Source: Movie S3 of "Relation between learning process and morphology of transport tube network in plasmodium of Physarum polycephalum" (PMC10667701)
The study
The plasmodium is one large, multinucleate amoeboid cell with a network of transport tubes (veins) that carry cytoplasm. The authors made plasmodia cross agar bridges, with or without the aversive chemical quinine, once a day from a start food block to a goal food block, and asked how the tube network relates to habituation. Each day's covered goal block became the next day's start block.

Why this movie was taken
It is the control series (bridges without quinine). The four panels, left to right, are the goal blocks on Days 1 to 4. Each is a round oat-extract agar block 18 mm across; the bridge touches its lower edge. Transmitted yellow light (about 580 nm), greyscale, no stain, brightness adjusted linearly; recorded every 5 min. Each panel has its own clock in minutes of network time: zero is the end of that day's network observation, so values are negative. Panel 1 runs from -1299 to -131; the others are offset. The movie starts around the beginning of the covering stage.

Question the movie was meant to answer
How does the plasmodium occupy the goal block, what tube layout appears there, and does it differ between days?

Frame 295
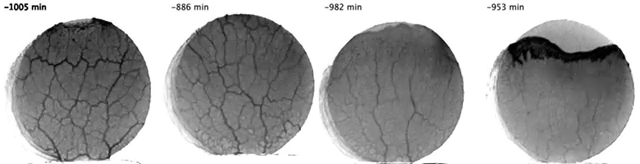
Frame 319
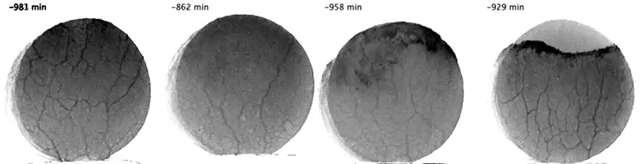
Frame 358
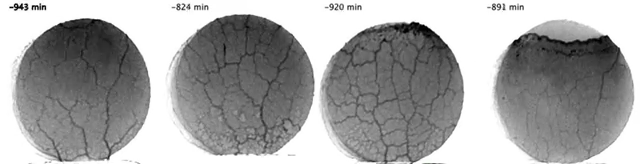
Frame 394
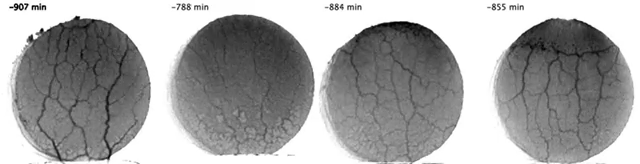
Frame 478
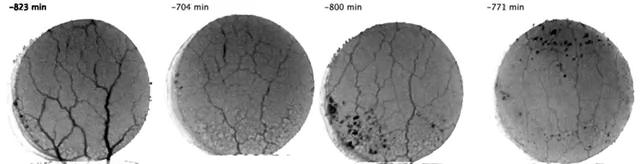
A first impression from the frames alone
The stalled front leaves a lasting positional imprint: band, row of clumps, transverse vein, clumps, transverse vein. Frames: the dense margin stalls near -947 to -915. After the sheet advances past it, nearly the same line carries a broken band (358), a row of separate clumps (367), a stout transverse vein (394-401), clumps again (434-501), and a partial transverse vein once more (534). The line outlives the band by about 2-3 h on ground that is otherwise continuous sheet. The notes describe the structures one by one, but not their shared position. Inference: the old edge may remain as a cortical seam, a slime or waste deposit, a fold, or a step in agar digestion that guides both gelation and channels.

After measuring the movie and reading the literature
Some pauses of a slime mould's edge become veins
When the advancing edge of a slime mould pauses and then moves on, a crosswise transport vein sometimes forms along the old edge (5 of 13 pauses by a fixed rule, 7 of 13 by a looser one) and can stay or reappear there for one to several hours.

A Physarum plasmodium covering a food block often moves in steps on later days: the edge pauses for tens of minutes as a dark, thick band, then a paler sheet pushes past it. The first reader saw one such line on control Day 4 reused by later structures and called it a lasting imprint.

Counts against the strong form come first. Of 13 stalls found automatically in six blocks, only 5 leave a transverse vein by a fixed rule; 7 pass the looser half of it. The reader's own stall passes only the looser half over the fixed window, since clumps enter it. The later clumps do not sit on the line: they centre about 1 mm ahead and spread widely. The late vein near 515-534 is partial. Passing stalls were not clearly longer than failing ones; they were later and further across.

What stands is the earlier sequence. The block hardly drifts. Band, bead row (359-373) and vein (391-415) share nearly one line. At its clearest (391-407) the vein follows the old edge with r=0.92-0.94, about 0.4 mm behind it and so inside the former band. Before clumps return its strength is 2.07, against 1.13 for the mirrored contour and at most 0.34 further back; a smooth arc fits equally well.

Similar lines occur in the Quinine movie: 4 of 10 stalls, at least one in each of four blocks, two of these near the rim. On Day 3 the line fades and returns in place; on Day 4 it lasts over 3 h. Across 170 contours, which are not independent, longer dwell goes with stronger later veins (rho 0.36), but among stalls duration does not decide the outcome.

No special mark is needed: the line waxes and wanes with the network, and ordinary veins also come back in place. The simplest account is that part of the thick margin, already joining the vein tips, is kept as a connecting vein. This is inference. A loop closing at the boundary of old and new sheet, or a slime or agar mark, is not excluded; staining, flow imaging or re-covering a cleared block would be needed and cannot be run here.

The paper pools tube angles and explains mesh by lost connection and nutrient; nothing read or viewed ties tubes to pauses. Eight searches and three other opened papers gave no earlier report.

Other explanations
1. Boundary between older sheet and newly covered cap: drained-region veins close into loops at that boundary, whatever the margin was. FOR: passing lines are mostly late and far across the block; duration does not separate them. AGAINST: the vein matches the old band's position and a seam is seen early. Not separable here. About 20%.
2. Mark on the substrate (slime, waste, ledge). FOR: Video4 Day 3 fades (0.37, 421-471) and returns at +3 px (1.27, 501-601). AGAINST: ordinary veins also return in place; equally long stalls leave none. Needs staining or re-covering; cannot be run. About 13%.
3. Chance or block geometry. FOR: a parabola fits nearly as well; S3 Day 3 no better than a straight line. AGAINST: mirror 0.11 vs 1.09 (Video4 Day 3) and 0.39 vs 1.40 (Day 2). About 9%.
4. Imaging artefact: drift at most 0.3 px in S3 Day 4; Video4 drift was not measured. About 3%.

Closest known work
Nearest: PMC10667701 (opened), same data; transverse tubes appear only in an angle statistic. PMC7810851 (opened, passages): exploration alternates between refinement and pseudopod generation; same alternation, but the passages read do not place veins on former edges. PMC8789834 (opened, passages): 'stepwise' means a two-step design model. PMC8865844 (opened, passages): fan versus network regions. PMC13635908, PMC11528663, PMC11879620: abstracts only. Left as new: some transverse veins lie on a recorded former stalled edge. Older and closed literature was not reachable.

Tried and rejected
First ridge filter mislabelled direction; replaced and checked on a synthetic line. A check's window let the next stall's band leak in; S3 Day 4's first stall (207-241) looked reused there but fails in checks. Video4 Day 4's 279-319 stall looked reused in a check but fails the mirror (0.57 vs 0.77). Windows in a check were chosen by eye; a check replaces them with a fixed rule and lowers the count. A claim that the line persists better than other veins was not upheld in general (better on Video4 Day 4, worse on S3 Day 4). A claim that longer stalls leave veins holds across all contours but not among stalls.

